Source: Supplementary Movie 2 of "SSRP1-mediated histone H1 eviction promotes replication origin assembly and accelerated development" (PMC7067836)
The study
The authors inject Xenopus laevis embryos at the one-cell stage with mRNA for SSRP1 or parts of it, and ask whether this affects DNA replication, early cell divisions and the mid-blastula transition (MBT), when divisions stop being synchronous.

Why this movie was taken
It tests a shortened SSRP1 (Myc-ΔNTD) that lacks the N-terminal domain; companion movies test full-length SSRP1 and the N-terminal domain alone. Top panel: embryos injected with buffer (control). Bottom panel: embryos injected with Myc-ΔNTD mRNA. A bright horizontal strip separates the panels. The supplement says twelve embryos; more are visible, some cut off by the edges. Whole living embryos, colour stereomicroscope, fibre-optic light, no fluorescent marker. Methods give one frame every 3 min for about 8 h in total, played at 7 frames per second. No clock or scale bar is visible in the first and last frames.

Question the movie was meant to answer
Do embryos given Myc-ΔNTD mRNA differ from buffer-injected embryos in the timing or number of their synchronous divisions?

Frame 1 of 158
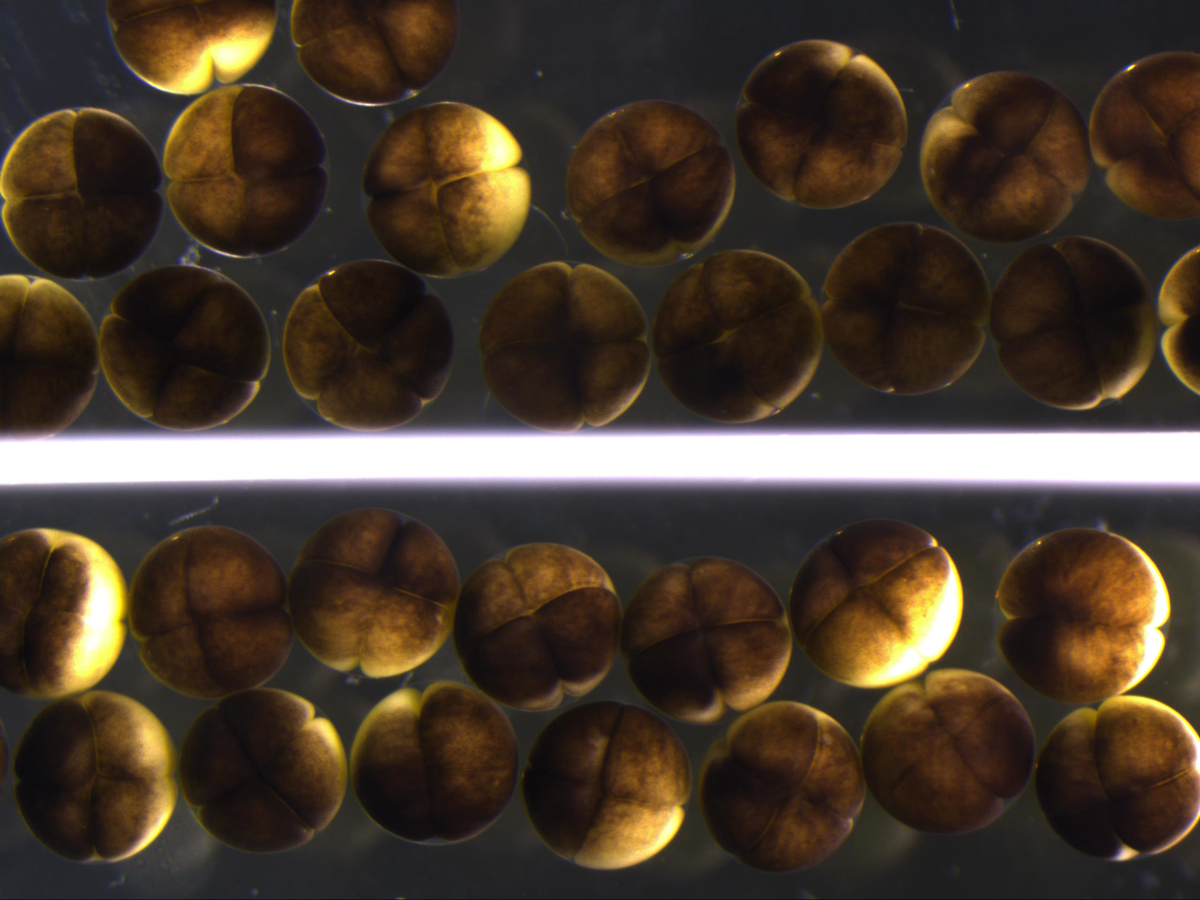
These are *Xenopus laevis* embryos in early cleavage, each cutting one large egg into smaller blastomeres without growing. Maternal cyclins, histones and replication proteins drive rapid alternation of S phase and mitosis with almost no gap phases, typically about half an hour per cycle at room temperature. After roughly twelve divisions, the rising ratio of DNA to cytoplasm is thought to exhaust limiting maternal factors, so cycles lengthen and lose synchrony at the MBT. SSRP1 partners Spt16 in the histone chaperone FACT, which helps open and rebuild nucleosomes during replication and transcription. In other systems its N-terminal region contributes to Spt16 binding, so Myc-ΔNTD tests whether the remaining domains can alter this timetable.

Most embryos are now at about the four-cell stage: two crossing furrows divide the dark, pigmented animal cap, while tilted embryos expose pale, yolky vegetal cytoplasm. Both groups have therefore completed first cleavage. In several Myc-ΔNTD embryos the second furrow is faint or not evident beside a strong first one, most clearly in the embryo at the end of the row nearest the strip, so they may be slightly behind the controls. Tilt, or small differences in fertilisation or injection time, could explain that, so this offset is the baseline against which later cycles must be judged.

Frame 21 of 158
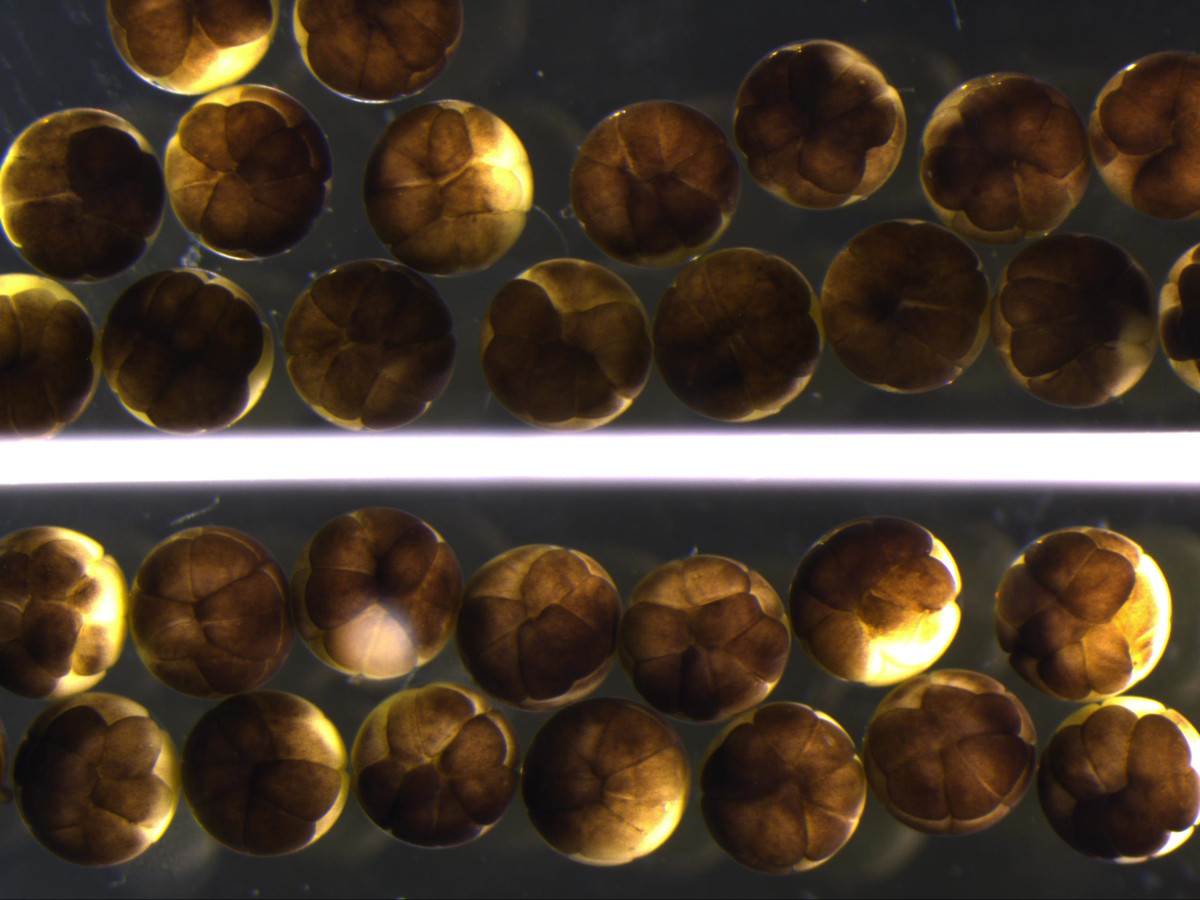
Both groups go through two more cleavages in about an hour, from four cells to roughly sixteen, so Myc-ΔNTD has not visibly stopped the early cycle. The Myc-ΔNTD embryos whose second furrow was faint complete it within about 10 minutes, so they were late rather than blocked. The third cleavage then runs horizontally, leaving a quartet of dark animal blastomeres ringed by paler vegetal cytoplasm. Yolk probably holds the nuclei and spindles toward the animal pole, which would make the animal cells smaller. The fourth furrows then split that quartet, giving the rosettes of wedge-shaped cells now seen in both groups.

Several controls begin third cleavage a few minutes before most treated embryos, but both groups are in the fourth by the end. The small starting offset therefore has not clearly widened. Stored maternal SSRP1 may sustain these cycles, or Myc-ΔNTD may still be accumulating from its mRNA, so later divisions remain the real test.

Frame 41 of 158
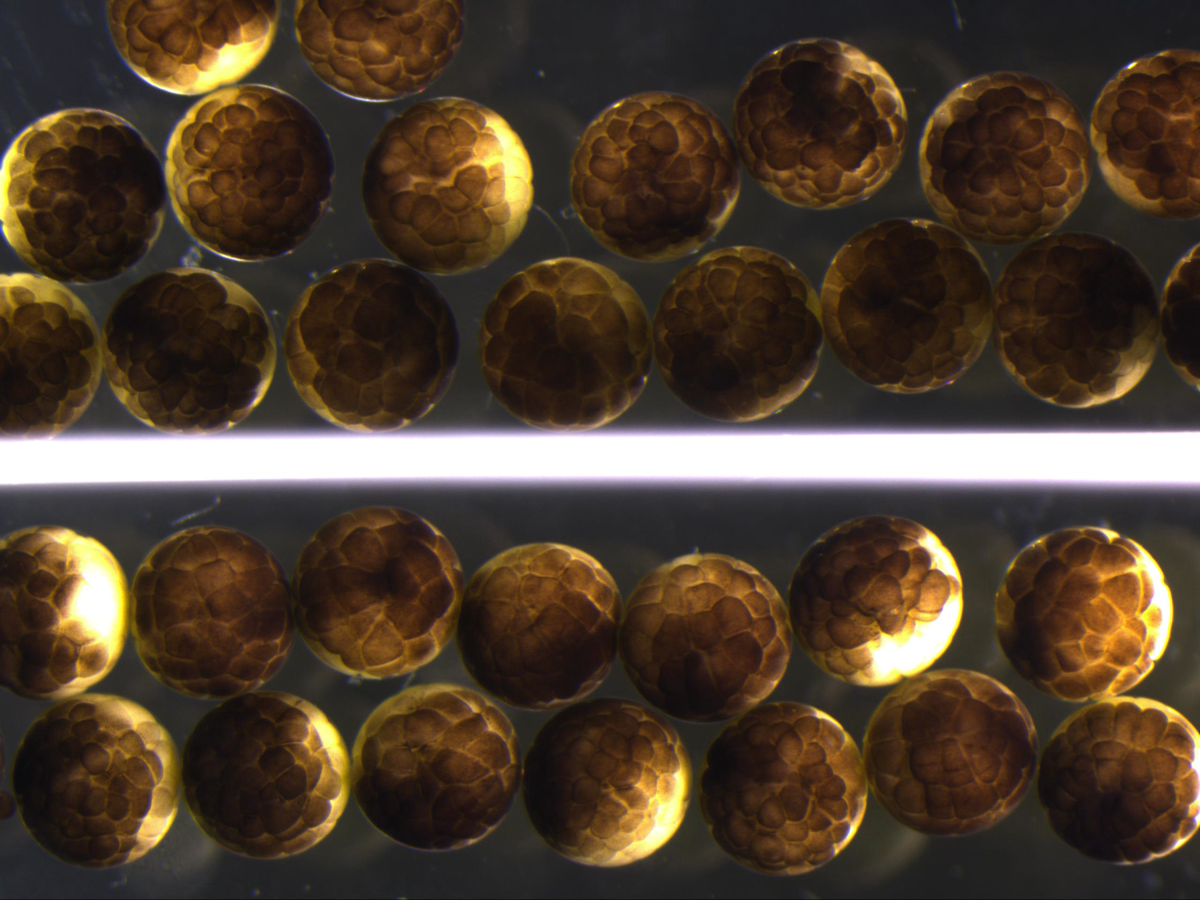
Both groups keep running rapid cleavage cycles, with the fifth, sixth and seventh rounds passing in this hour. Most embryos go from about 16 cells through 32 and 64, and the seventh round, toward 128, is under way or just done. Blastomeres bulge apart and then flatten against one another again about every 25 minutes in both groups. This probably reflects cortical tension rising and falling with the Cdk1 cycle, so it reports the clock as well as cell number. Within an embryo the animal blastomeres still divide nearly together, while yolky vegetal cells stay larger.

Most controls now show a fresh round of small, rounded animal cells. Several Myc-ΔNTD embryos still have larger, flatter ones, but others, such as one at the near end of the outer row, have just divided again. On average the treated group reaches each wave only about 2 to 4 minutes after the controls, no more than at the fourth cleavage. The starting offset is therefore enough to explain the difference, and a longer cycle is not needed.

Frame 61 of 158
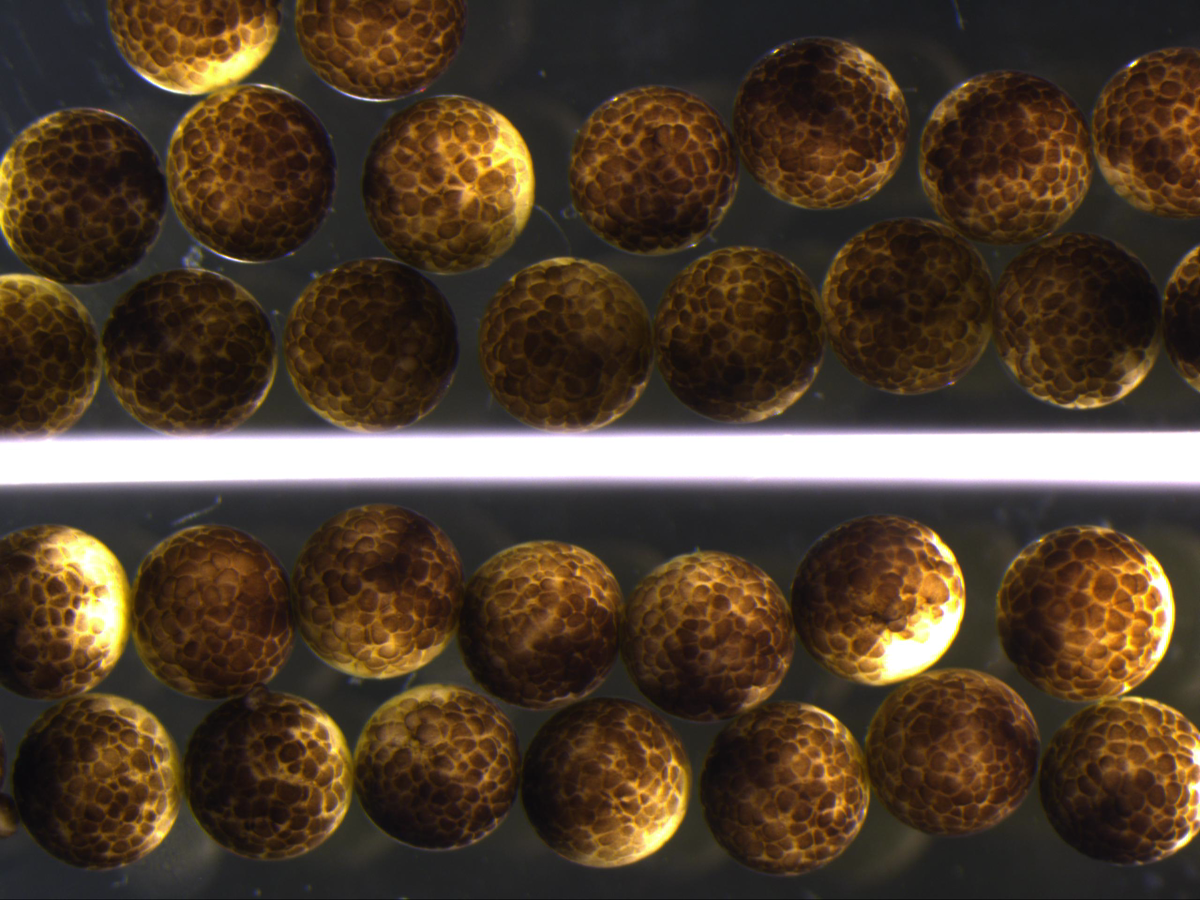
Both groups keep cleaving quickly, completing the eighth and ninth rounds in this hour and turning coarse blastomeres into a fine-grained blastula of roughly 500 cells, if every cell kept up. The embryos stay nearly the same size, so each round divides a fixed cytoplasm among more nuclei and raises the DNA-to-cytoplasm ratio toward the MBT. Pale rims now outline the dark animal cells, probably because newly inserted membrane carries little cortical pigment.

Myc-ΔNTD embryos still round up, divide and flatten in waves, so replication and mitosis continue. Their average lag shrinks to about a minute at the ninth wave, well within the spread among siblings, which argues against a steadily longer cycle. Two treated embryos keep conspicuously large cells beside a puckered patch, one next to its vegetal region and one in the outer row. Another has a small dark bleb from about mid-interval, and one cut off by the edge also carries a bulge. These look like local defects, perhaps from injection, rather than a group response. Neither group loses synchrony: the waves still pass through each embryo as a whole.

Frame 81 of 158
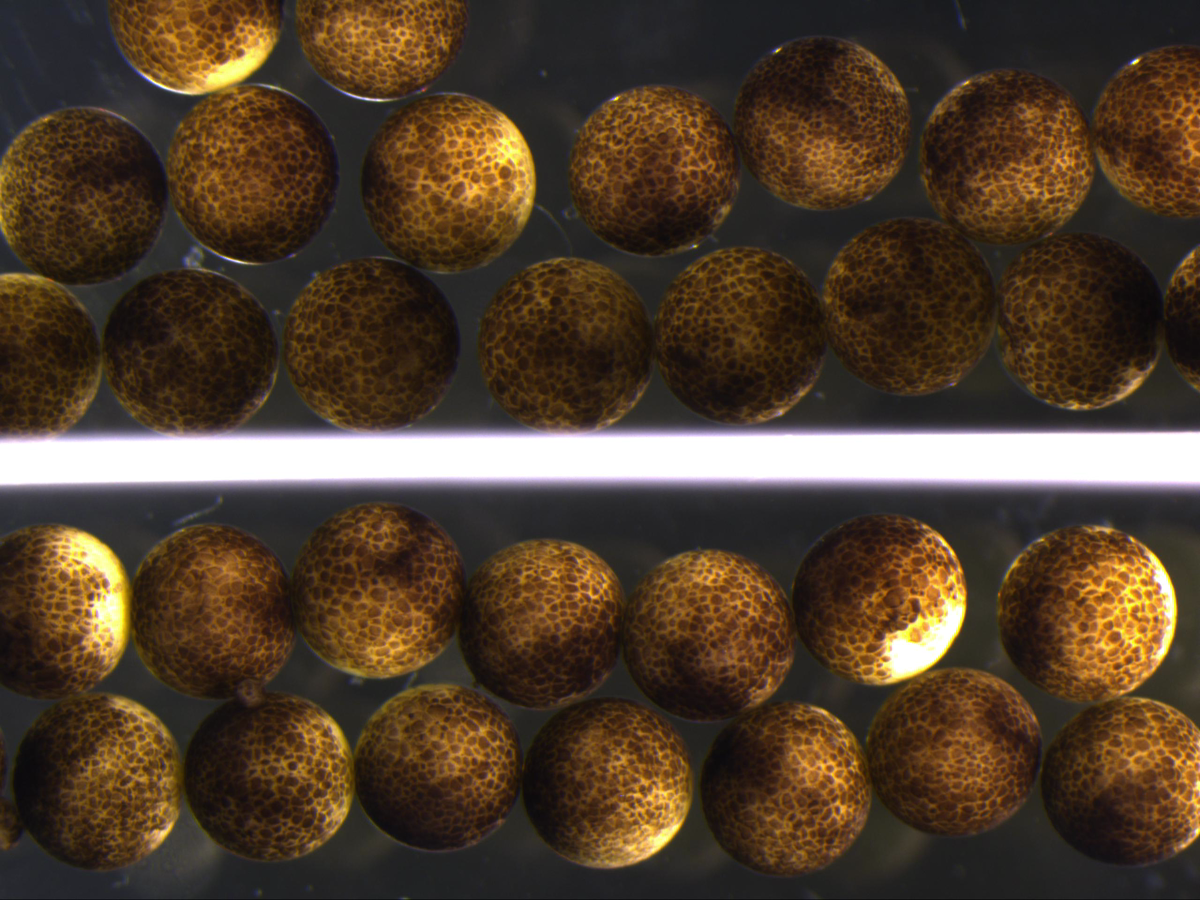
Both groups keep dividing quickly over this hour and approach the MBT. Centre-to-centre spacing of surface animal cells falls by about 40%, which fits the tenth and eleventh rounds seen as two more waves of rounding. Each embryo now has probably one to a few thousand cells. With little change in embryo size, DNA keeps rising against a fixed pool of replication factors and histones, the titration thought to lengthen cycles.

The Myc-ΔNTD cells shrink in step with the controls' and now match them in average spacing, with waves only about 2 minutes apart. The embryo at the far end of the row nearest the strip is coarser and now divides about 15 minutes behind its group, so it cycles more slowly on its own. Some controls in the row nearest the strip also trail their group, and tilted controls show large cells toward their yolky side. The group lag has therefore not grown, which weakens the idea of a steadily longer cycle. The large cells beside one treated embryo's vegetal region have divided, so they were delayed rather than arrested, although that margin stays ragged. Single divisions are hard to follow, but embryo-wide waves about every 25 to 27 minutes show that most surface cells still divide nearly together.

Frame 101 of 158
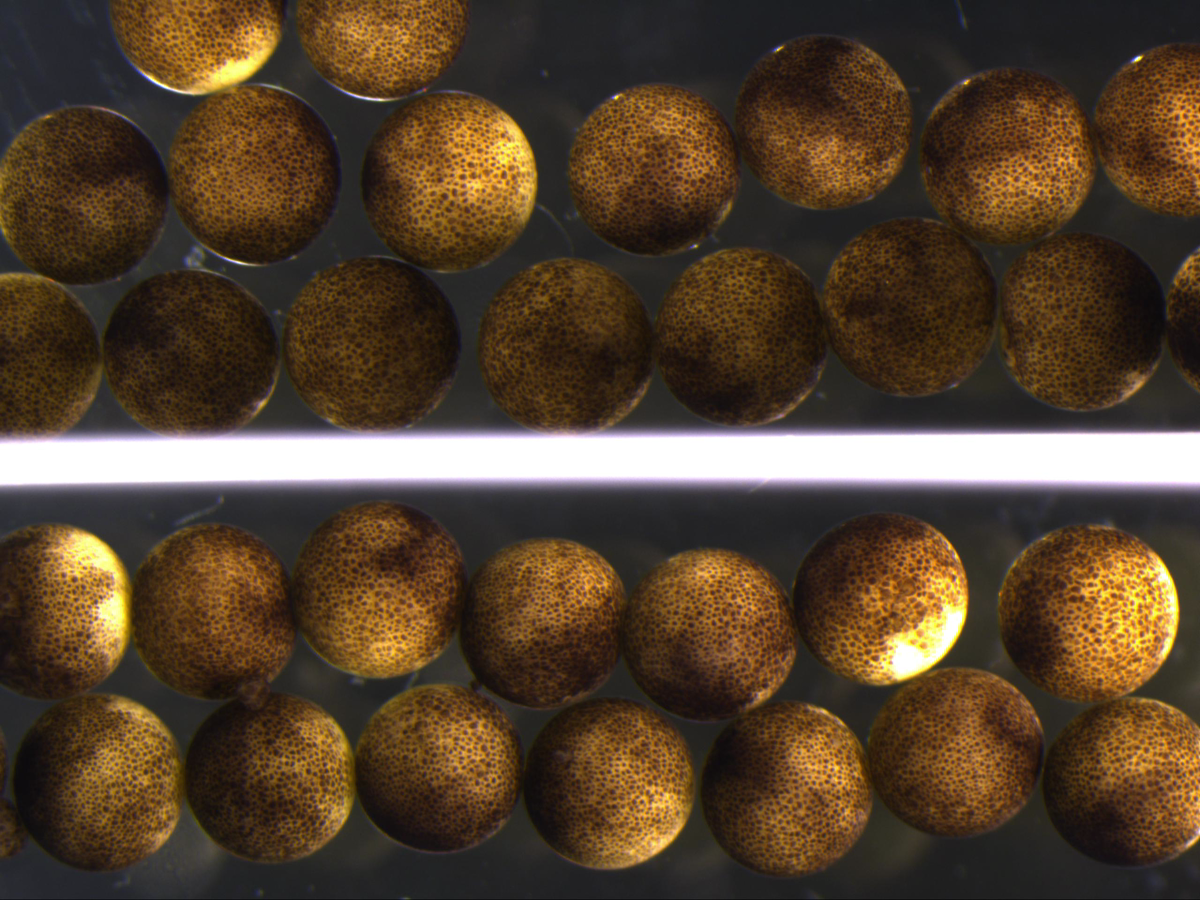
Both groups pass the twelfth and thirteenth cleavages in this hour and are probably entering the MBT. Surface cell spacing falls by about another 40%, which fits two more rounds. In both groups animal cells round into separate dark beads, pack into angular sheets, then begin to bead again near the end. Neighbours therefore still round largely together, but the twelfth and thirteenth waves are about 30 minutes apart, against 25 minutes in earlier cycles, and the later waves are weaker. The lengthening after twelve cleavages is small, but it appears in both groups.

In *Xenopus laevis*, the rising DNA-to-cytoplasm ratio titrates out four replication initiation factors, and Chk1 adds to this by triggering degradation of one of them, Drf1 (PMC5505860). That is the known explanation for such slowing, though the movie does not report it. Most Myc-ΔNTD embryos stay as fine-grained as the controls and reach both waves at nearly the same time, so the protein shows no clear effect on division number or progress. The coarse embryo at the row's end still divides, now about 20 minutes late, and the one with the ragged vegetal margin also divides further, so neither is arrested. Two more treated embryos now carry small surface protrusions. No gastrulation movements are evident.

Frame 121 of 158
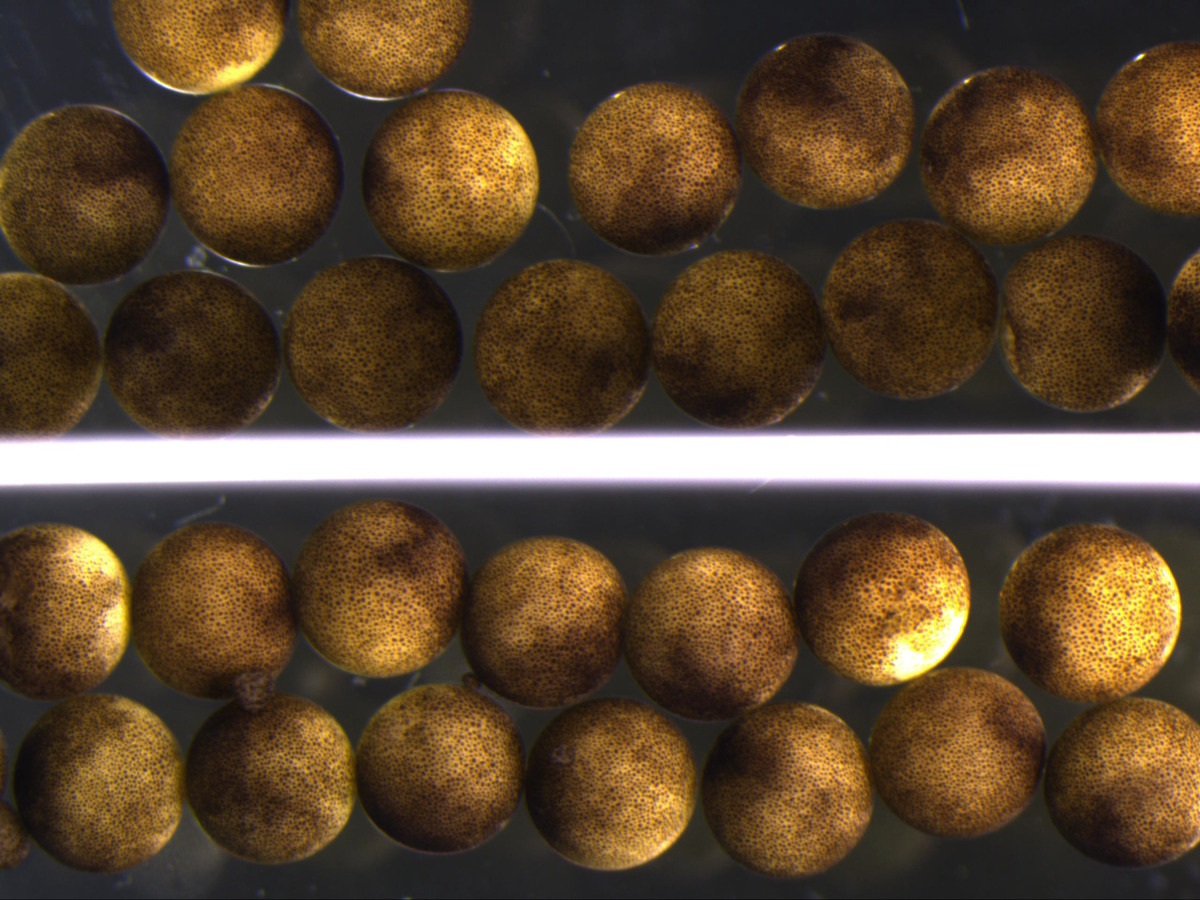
Both groups cross into slower, less coordinated division, the behaviour expected of the MBT. One more weak wave of rounding, the fourteenth cleavage, passes about 20 minutes into this hour, some 40 minutes after the one before it. Embryo-wide waves then fade almost everywhere and surface movement falls sharply, at the same time in both groups. Surface cell spacing shrinks by only about 15 to 20%, which fits about one round, against two to three per hour earlier. In *Xenopus*, this slowing accompanies Chk1 activation, the return of gap phases and large-scale zygotic transcription, none of which is visible here.

Myc-ΔNTD embryos slow along with the controls, and their average cell spacing is the same. The coarse embryo at the row's end keeps dividing about 20 minutes behind: its cells shrink gradually, then much of its pale side becomes finer near the end while the darker side stays coarser. This could mean that regions now divide out of step, although curvature and pigment make that uncertain.

One control's margin, already notched, opens into a dent lined with pale tissue, and the bleb on one treated embryo enlarges. Both look like local damage or extrusion, although an early blastopore cannot be excluded for the dent. Neither group shows clear gastrulation.

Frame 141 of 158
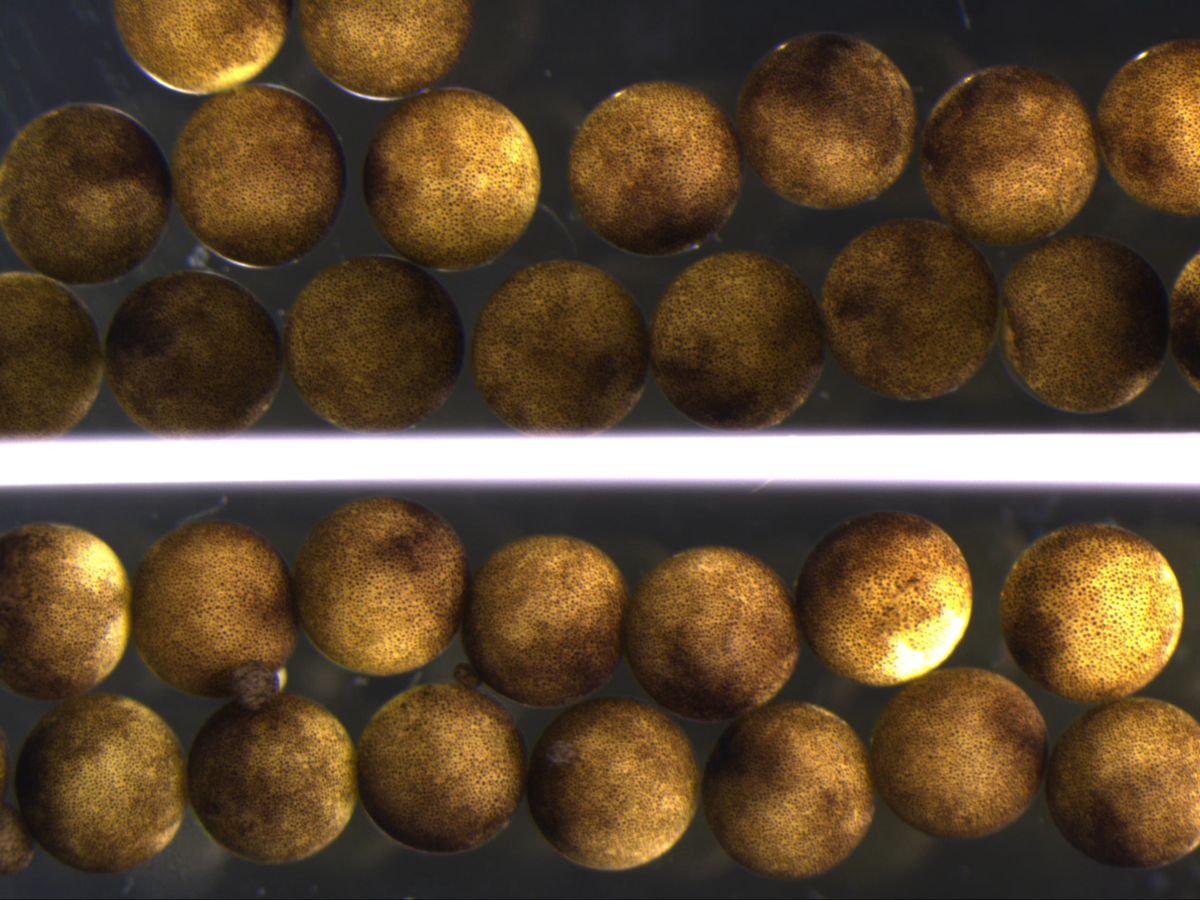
Both groups keep dividing at a slow post-MBT pace. Surface cell spacing falls by only 5 to 10% over the hour, which fits less than one full round for the surface as a whole, and the dark pigmented centres of individual cells shrink and crowd together. No wave of rounding sweeps whole embryos, as expected if cells now divide out of step, although such small cells could hide one.

Myc-ΔNTD embryos become finer to the same degree, so they still track the controls through this slowing with no sign of arrest. The embryo with an exposed pale vegetal side now has the coarsest surface, and its neighbour at the end of the row has nearly caught up with the coarser controls. This variation among siblings argues against a uniform effect of the protein.

The control's marginal dent becomes shallower for most of the hour, then begins to open again at the end. A blastopore groove should deepen and lengthen steadily, so a local defect that closes and reopens is more likely, but the question stays open. The treated embryo's bleb enlarges further while the embryo around it keeps dividing. Gastrulation is still not evident.

